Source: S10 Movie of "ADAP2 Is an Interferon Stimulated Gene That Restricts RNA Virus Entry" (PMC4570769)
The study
The authors express tagged ADAP2 in cultured human cells, follow where it goes, and test what it does in the cell and during virus infection. ADAP2 has a domain that acts as a GTPase-activating protein (GAP) for the small GTPase Arf6, and two PH domains that bind membrane lipids (phosphoinositides).

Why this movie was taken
It is the wild-type member of a set of three, to be compared with films of ADAP2 lacking the Arf GAP domain and of ADAP2 with a point mutation (R53Q) that abolishes GAP activity. U2OS cells (human osteosarcoma line) were transfected with wild-type GFP-ADAP2 and filmed from about 48 h after transfection, in a 37°C, CO2-controlled incubator microscope. Green is GFP-ADAP2, the only marker; single panel. No virus or drug is mentioned for this movie. Images were captured every 10 min; the file has 25 frames, with no printed clock. Scale not given.

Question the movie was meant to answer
Where in the cell is wild-type ADAP2, and does its distribution change over time, and if so how?

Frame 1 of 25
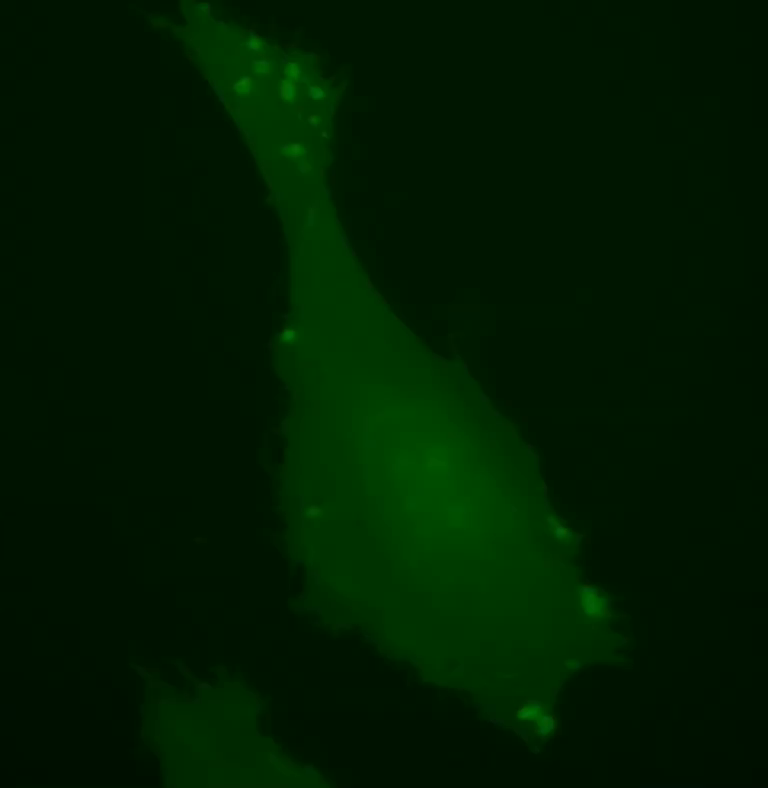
ADAP2 works where membrane lipids meet Arf6 signalling. Its PH domains can hold it on phosphoinositide-bearing membrane, and its GAP domain speeds GTP hydrolysis by Arf6, turning that GTPase off. In other work, Arf6 cycling governs actin ruffling, macropinocytosis and the return of endosomes to the surface, so where ADAP2 binds tells us which membranes it could act on. With GFP-ADAP2 as the only marker, this film asks whether the wild-type protein stays put or moves between compartments, the baseline for the two GAP-deficient versions.

At the start, this U2OS cell holds ADAP2 in two pools. A diffuse, probably soluble pool fills the body and the long extension; its extra brightness mid-cell may reflect the thicker region around the nucleus, or some protein inside it. A second pool is concentrated in discrete spots near the periphery: about ten crowd the broadened end of the extension, the largest lie at the margin and tip of the opposite end of the cell, and two smaller ones sit along the flank. The area around the nucleus has no comparable spots. These could be vesicles such as macropinosomes or endosomes, or folded, ruffling membrane; one rather soft frame cannot separate them, and overexpression could contribute. The visible part of the neighbouring cell shows only diffuse protein.

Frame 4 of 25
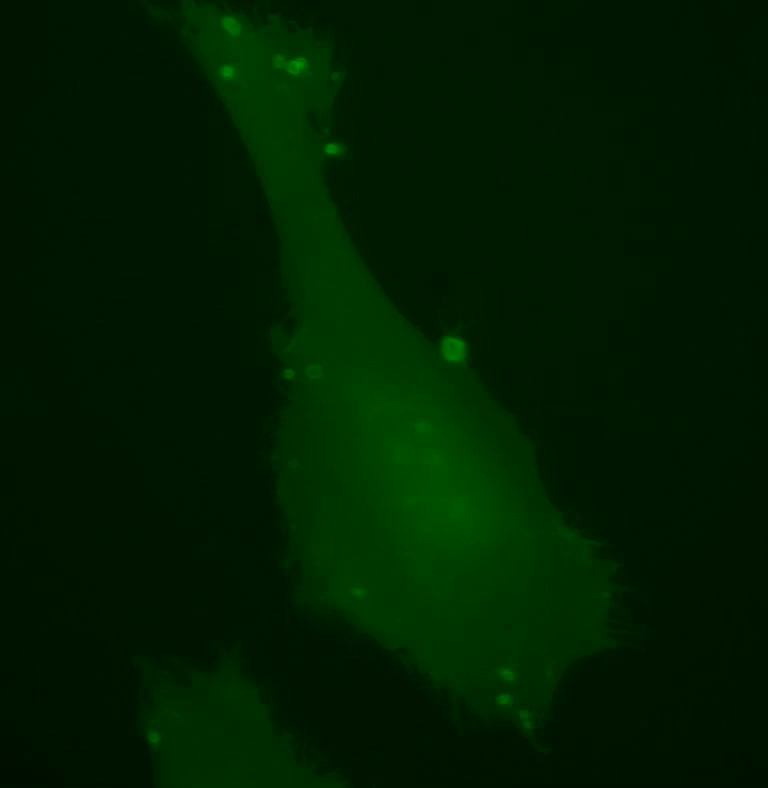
ADAP2 is turning over quickly on peripheral membrane, and some of its spots are now resolved as hollow. In about 30 min, the two patches on the margin beside the tip are lost within one frame, while the tip's own patch spreads into a curved, ruffle-like band and is then replaced by small spots. On the opposite flank, a spot gives way to an elongated streak and then to a small ring and a dot. A larger ring appears at the other margin, and rings also form in the extension. Rings with a dim centre suggest ADAP2 coats a membrane around an unlabelled lumen, favouring vesicles over aggregates. The image also sharpens in the last frame, so earlier spots could already have been hollow; this need not be a change from solid to ring.

The band-then-spots order fits ruffles closing into macropinosomes, which in other cells carry phosphoinositides that PH domains could bind. At 10 min spacing I cannot prove that one structure became the next, and the ring at the margin could be a circular ruffle. The diffuse pool looks steady, so ADAP2 may exchange between cytosol and membrane. The neighbour now has a spot at its edge, and a faint one lies over the nuclear region.

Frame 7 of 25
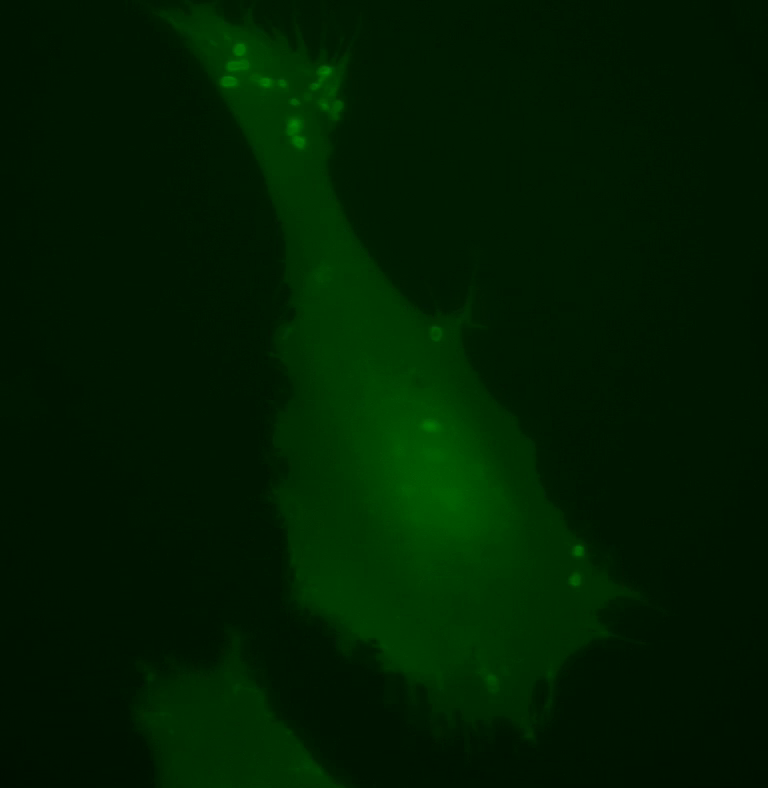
ADAP2 is being recruited repeatedly at certain stretches of the cell edge, and many of its structures there are gone within 10 to 20 min. On the concave margin, the large ring gives way within 10 min to a smaller, blurred spot just inside the edge. That spot is gone by the next frame, leaving only a dot near new thin protrusions, and then a small ring appears just inside the same margin. This fits a ruffle or vesicle being taken in and shedding ADAP2, followed by another event at an active site, though fusion or loss of focus could also remove the signal. The opposite flank and the neighbouring cell behave alike: each carries one or two edge bodies for part of the interval and ends it bare.

The extension's end now holds over a dozen spots and rings, up from about six. A pair first at its edge later lies further inside, consistent with about 20 min of inward transport with the coat still on. Two spots appear at the far corner while those near the tip dwindle. The spot over the nuclear region persists throughout, so it may be a longer-lived compartment.

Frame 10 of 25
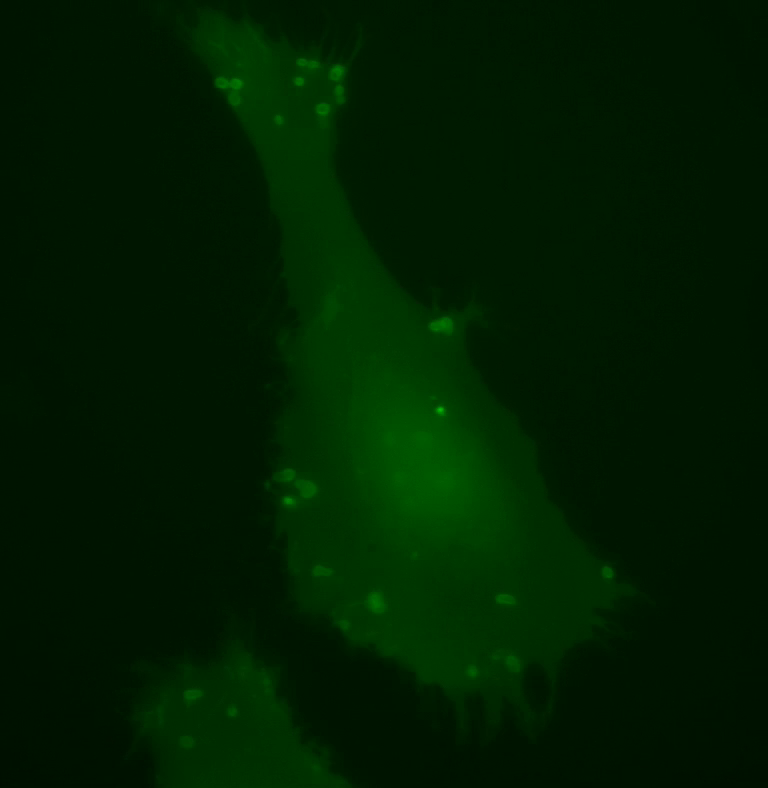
ADAP2 is returning to membrane that had lost it. The flank opposite the concave margin, which carried scattered bodies earlier but was bare at the start of this interval, gains a faint spot, then two larger bodies, then within 10 min a cluster at the edge with several more along the lower flank. The neighbouring cell, also briefly without spots, goes from diffuse signal to three discrete structures. Both now hold more than before, so recruitment seems to come in local bouts, probably of ruffling and uptake that generate phosphoinositides, though a focus shift could add to the gain.

Near the far corner, two edge spots are followed by a single body or pair progressively deeper in the cytoplasm. If these are one lineage, the coat survives about 30 min of inward travel. Fusion of the pair is possible but unproven.

The concave site loses its ring, then regains a larger patch, supporting repeated recruitment there. The spot over the nuclear region persists, becoming more compact and brighter, yet no perinuclear pool builds up.

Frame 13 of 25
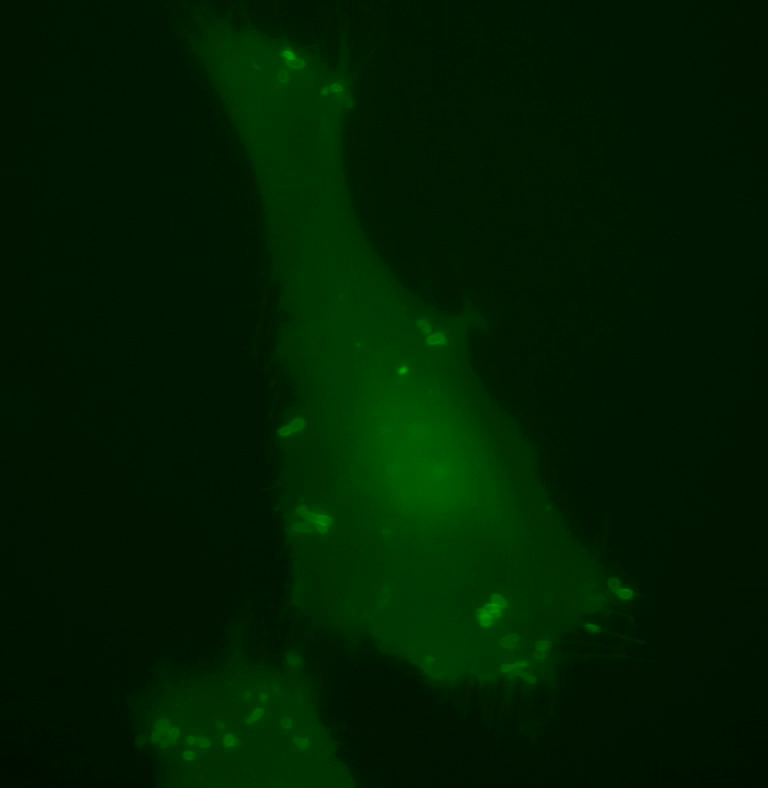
ADAP2-coated compartments are now gathering into groups. Inside the far corner, one body becomes two, then three, then a compact cluster of at least four, whose separate outlines argue for tethering or early fusion rather than complete merging. A dense clump of rings appears at the adjacent edge, but 10 min later only streaks and a few rings remain there. Some may have moved in to join the inner cluster; recruitment onto membrane already there would look similar.

On the opposite flank, round bodies give way to elongated profiles with bright borders and a dim core. Their differing orientations argue against stage motion; they could be tubulating or stretched vesicles, or folded membrane seen edge-on. At the concave site a pair of rings persists for about 20 min, drifting slightly inward, so ADAP2 can stay bound for at least that long.

The neighbour gains about ten structures while the extension loses some, again pointing to local control. The spot over the nuclear region, nearly still until now, shifts toward the extension and off that region in the last step, so it is probably a mobile compartment.

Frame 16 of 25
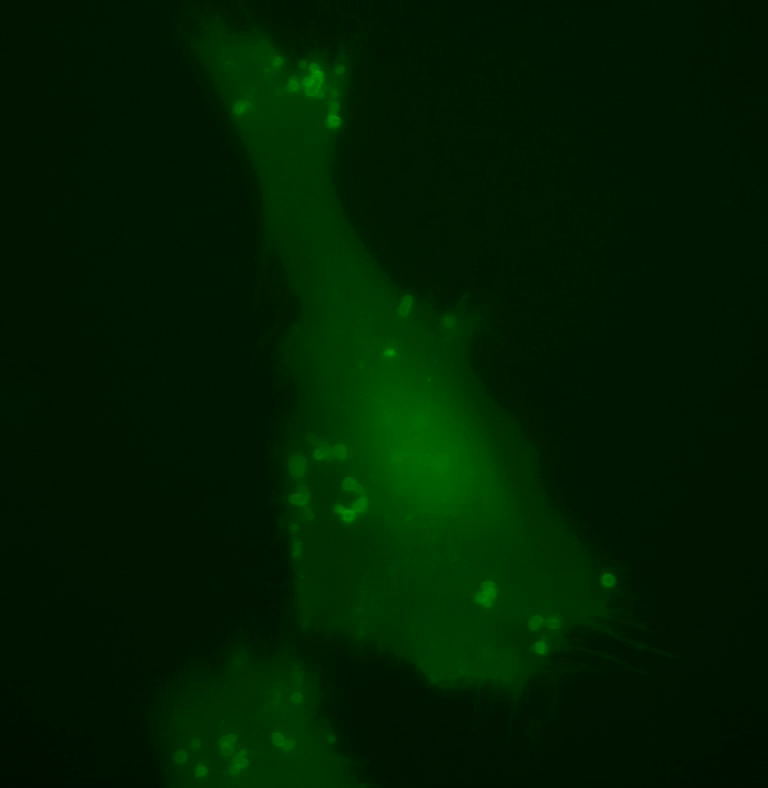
ADAP2-coated compartments are moving inward along the flank opposite the concave margin while new ones form behind them. The elongated profiles there give way to paired bodies farther inside, then to an arc of touching rings facing the nucleus, with a fresh row of bodies now at the edge. The change from stretched to rounded profiles fits vesicles relaxing after uptake, though a change in orientation could look similar.

At the far corner, paired bodies are followed by a long, beaded streak, then within 10 min by separate round structures. A ruffle or tubule breaking up would explain this, as would a row of vesicles dispersing.

The inner cluster spreads, then contracts, but stays coated throughout. A smaller body approaches it and is gone by the last frame; fusion or coat loss are both possible. ADAP2 can therefore outlast entry, and the arc, only about one or two ring-widths from the presumed nuclear region, is its first collection so close to the nucleus. The extension regains about a dozen structures, so its earlier loss was temporary.

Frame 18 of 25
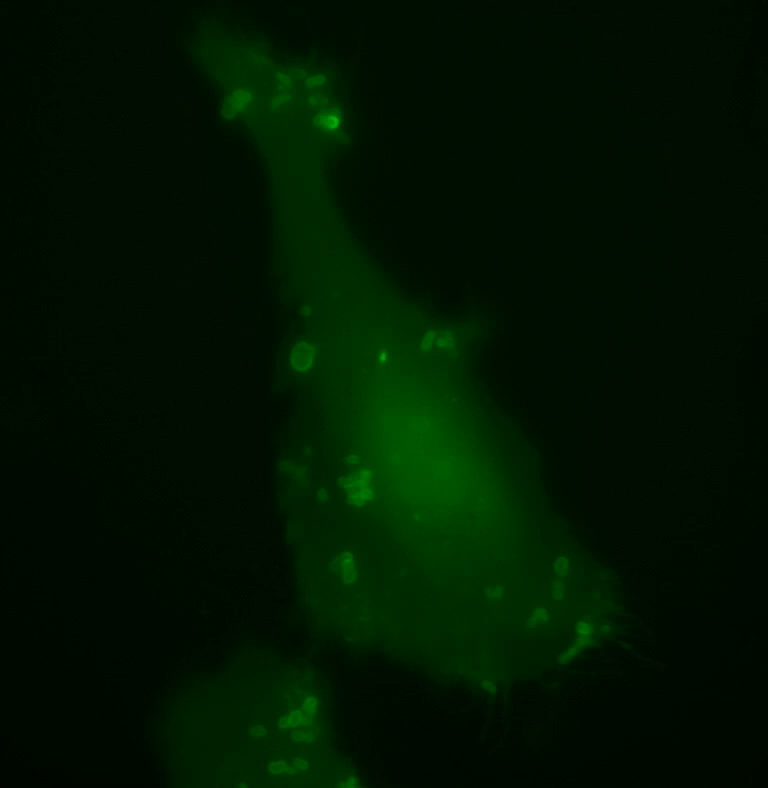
Coated compartments on the flank opposite the concave margin are gathering beside the presumed nuclear region, while ADAP2 is being lost from an older group. The open arc of rings closes into a compact cluster of at least six, as the row at the edge thins to faint remnants. Inward transport and tethering would explain this, though the edge bodies may simply have lost their coat. Meanwhile the far-corner cluster shrinks to an elongated profile, then a dim pair. Other structures stay bright, so bleaching alone is unlikely; coat shedding, dispersal, fusion or loss of focus could each contribute, and the cell margins do soften in the last frame. ADAP2 thus seems to persist after entry, but not always.

Farther up the same flank, a large oval with a dim lumen appears and is followed by a rounder ring. This is the clearest support yet for stretched vesicles relaxing. The ring spans about a fifth of the presumed nucleus's length, a plausible size for a macropinosome (0.2 to 5 µm in other cells, PMC4179697), though the film has no scale. New streaks and bodies at the far corner, with enlarged structures in the extension, show that recruitment continues.

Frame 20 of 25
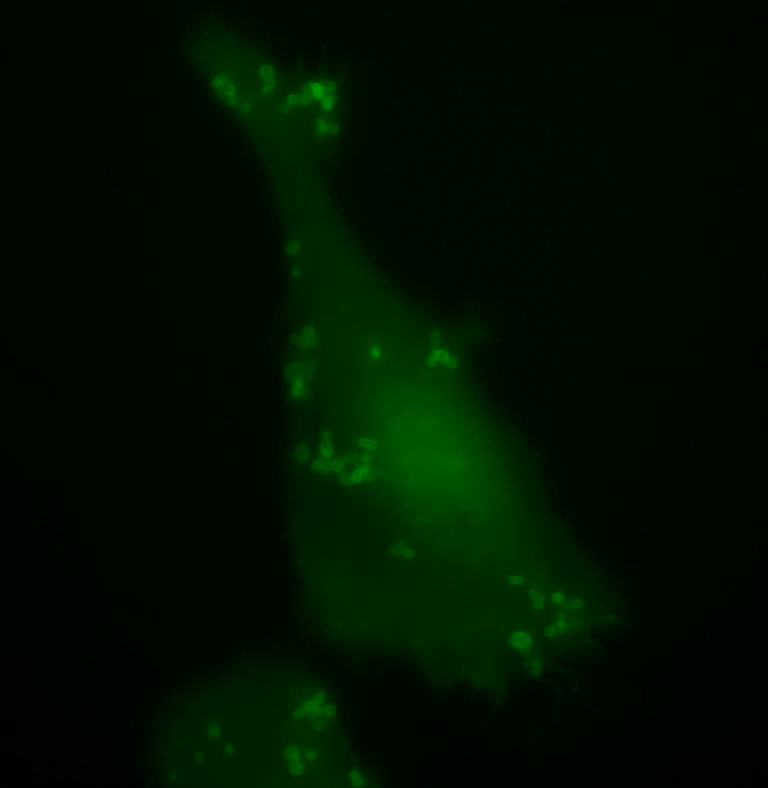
ADAP2-coated compartments are joining the group beside the presumed nuclear region, which grows by addition from the edge rather than shedding its coat. The compact cluster loosens as separate rings appear between it and the margin, then within 10 min rings and short profiles form a chain reaching back toward the edge. Their distinct outlines still favour tethering over complete fusion. Counting from the first arc of rings, a one-sided juxtanuclear group has now lasted about 40 min.

Below it, an elongated body is found progressively farther inside over both steps, as expected for inward transport. Its signal falls by about half over the same 20 min, mostly in the first step; partial coat loss, separation of an overlapping vesicle or a change of orientation or focus would all look like this.

At the far corner, the edge streak gives way to a large oval, then a rounder ring slightly inward, again fitting ruffle closure and macropinosome rounding. The large ring on the flank instead becomes lopsided and is replaced by smaller, irregular structures; fission, collapse or overlapping new vesicles could explain this. Recruitment also reaches the flank nearer the extension, where two spots appear.

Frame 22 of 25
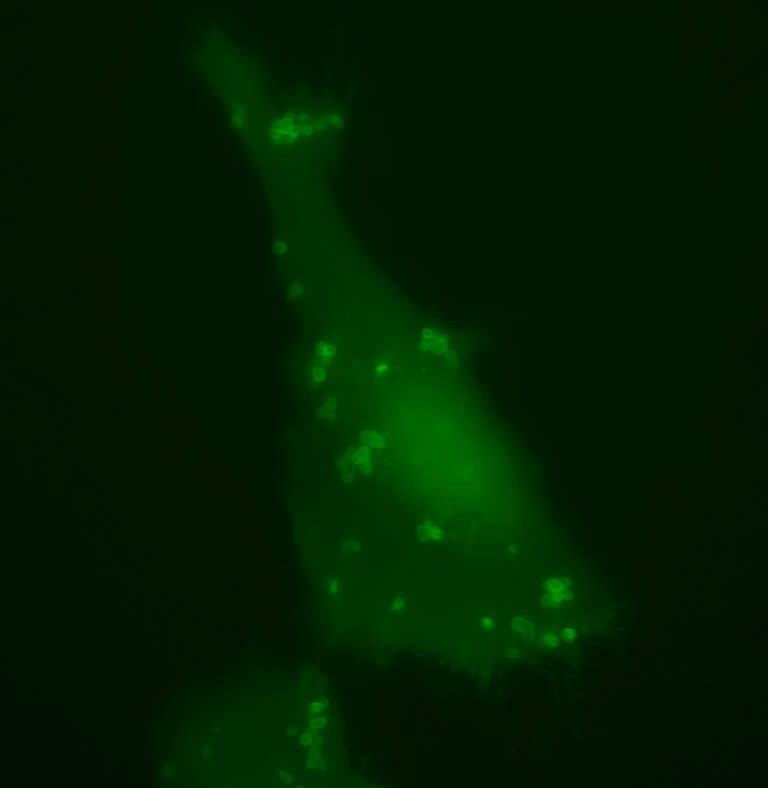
ADAP2-coated compartments are gathering at several sites at once, so clustering is not a peculiarity of one flank and may be a common stage after entry. In the extension, scattered groups collect within 10 min at the base of its broadened end, then pack into a clump of rings with a beaded tail reaching the margin, leaving the tip nearly bare. Far-corner bodies gather into a rosette, and the concave site's elongated pairs give way to a compact group of rings. Visible separate rims still favour tethering, probably aided by transport along the cytoskeleton, over completed fusion.

Beside the nuclear region, the chain contracts inward as its edge end empties. The body below it is deeper and is now a multi-part group holding more ADAP2 than before, so vesicles may have joined it. The whole image is brighter in the last frame, background included, so brightness alone does not show recruitment. New spots along the lower flank do show that peripheral supply continues.

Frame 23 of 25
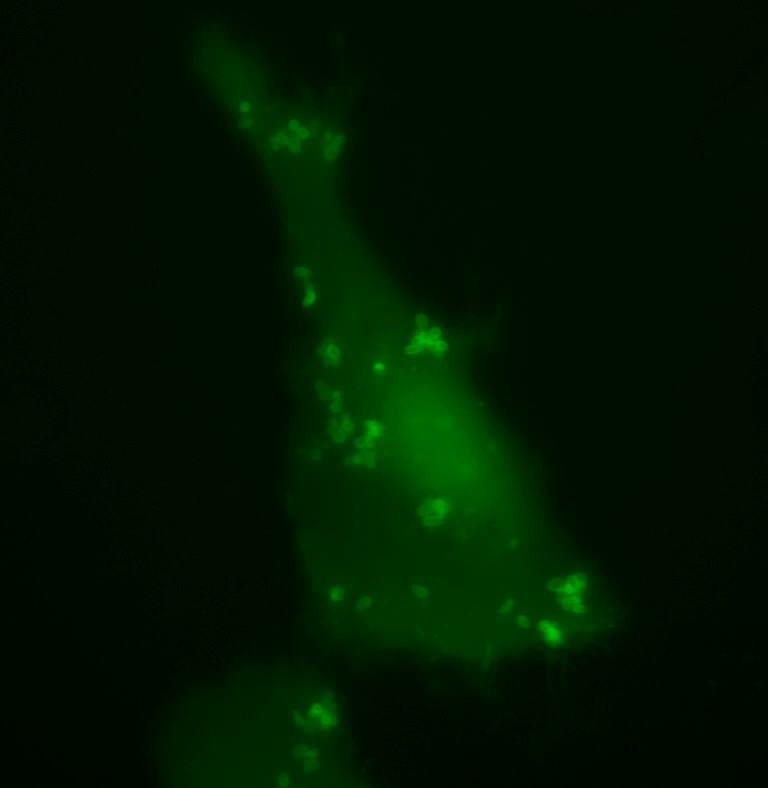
ADAP2-coated compartments keep clustering, but the clusters are now seen to be reversible. In the extension, the clump and its beaded tail open within 10 min into two groups of distinct rings, and the concave-site group spreads to show five or six rims. Membranes that had fully fused would not separate this way, so these groups are probably held by loose tethering or shared cytoskeletal tracks.

Elsewhere, gathering continues. The neighbour's row of edge bodies is replaced by one large and one smaller cluster, and the far corner's edge pair becomes a single clump beside its rosette. The group below the nuclear region sits deeper, against that region, and is rounder, but internal rims still show. Beside the main juxtanuclear group, new rings lie next to it, probably arriving from the flank. ADAP2 thus remains bound during this inward travel, while the lower flank keeps only scattered small bodies.

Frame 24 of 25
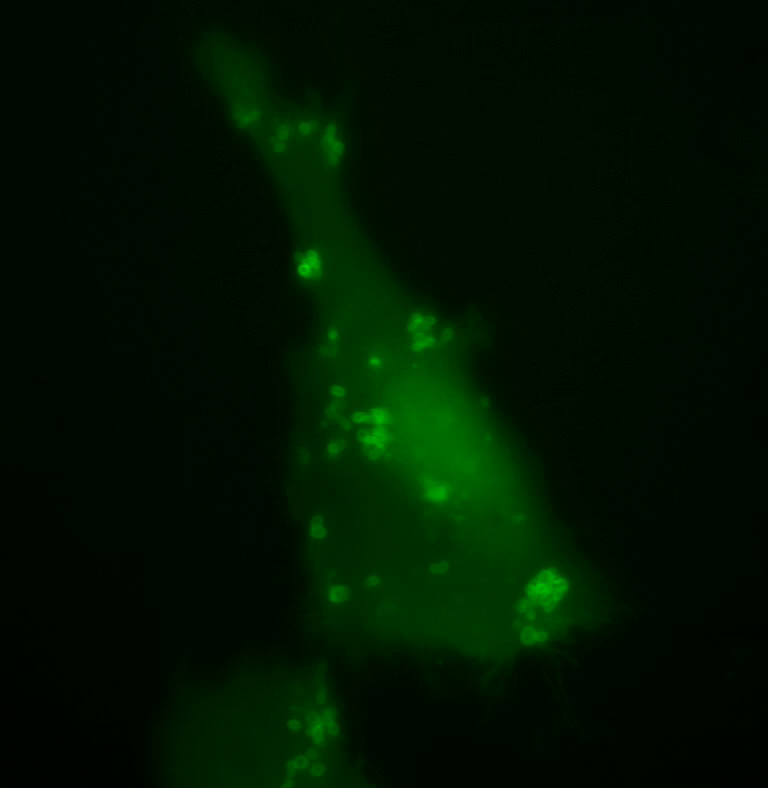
ADAP2-coated compartments are joining larger groups at some sites while loosening at others, which supports reversible tethering. At the far corner, the rosette becomes a mulberry-like cluster of many packed rims, slightly farther inside. The two small bodies nearby are replaced by a chain of rings linking it to the margin, and the edge clump resolves into a large ring and a smaller one, so that clump was vesicles and not one solid mass. Conversely, the neighbour's clusters open into separate rings, and the extension's larger group thins out.

The group below the nuclear region now lies against its border, smaller and blurred. It may be tightening or rising out of focus over the nucleus, so I would not read this as coat loss. The main juxtanuclear group gains compact rings as the flank beside it thins, again consistent with inward delivery. A new pair on the lower flank, and a tight cluster replacing the two bodies near the extension, show that recruitment and gathering still run together.

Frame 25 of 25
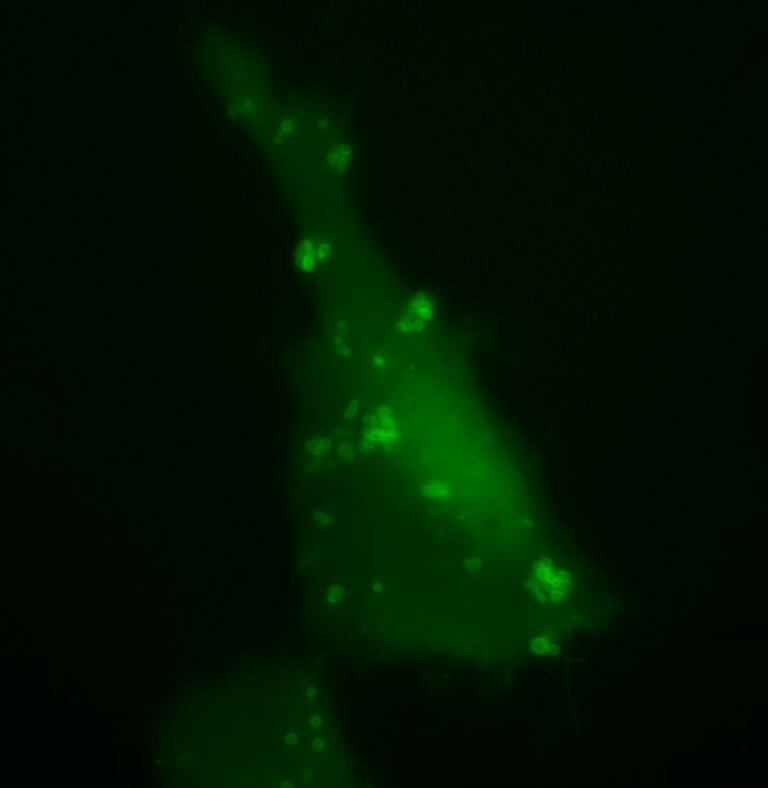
ADAP2-coated compartments end the film tightly grouped in the main cell while those in the neighbour disperse. The main juxtanuclear group draws its two lobes into one rosette, and the concave-site group compacts and shifts toward the extension. At the far corner the cluster keeps many separate rims while the linking chain disappears; its vesicles may have joined the cluster or shed ADAP2. These still look like tethered vesicles, not a fused mass. The group near the extension opens into distinct profiles, and the neighbour's clusters are reduced to a few separate rings. The body against the nuclear border holds its place, so inward movement has probably stalled there.

Over about four hours, wild-type ADAP2 went from mostly peripheral spots to coated, probably macropinosome-like vesicles that cluster, some beside the nucleus, with a diffuse pool remaining. The cell margins look softer than at the start, so a higher focal plane may exaggerate the deep pool. Whether GAP activity drives this needs the two mutant films; the vesicles' identity needs other markers.

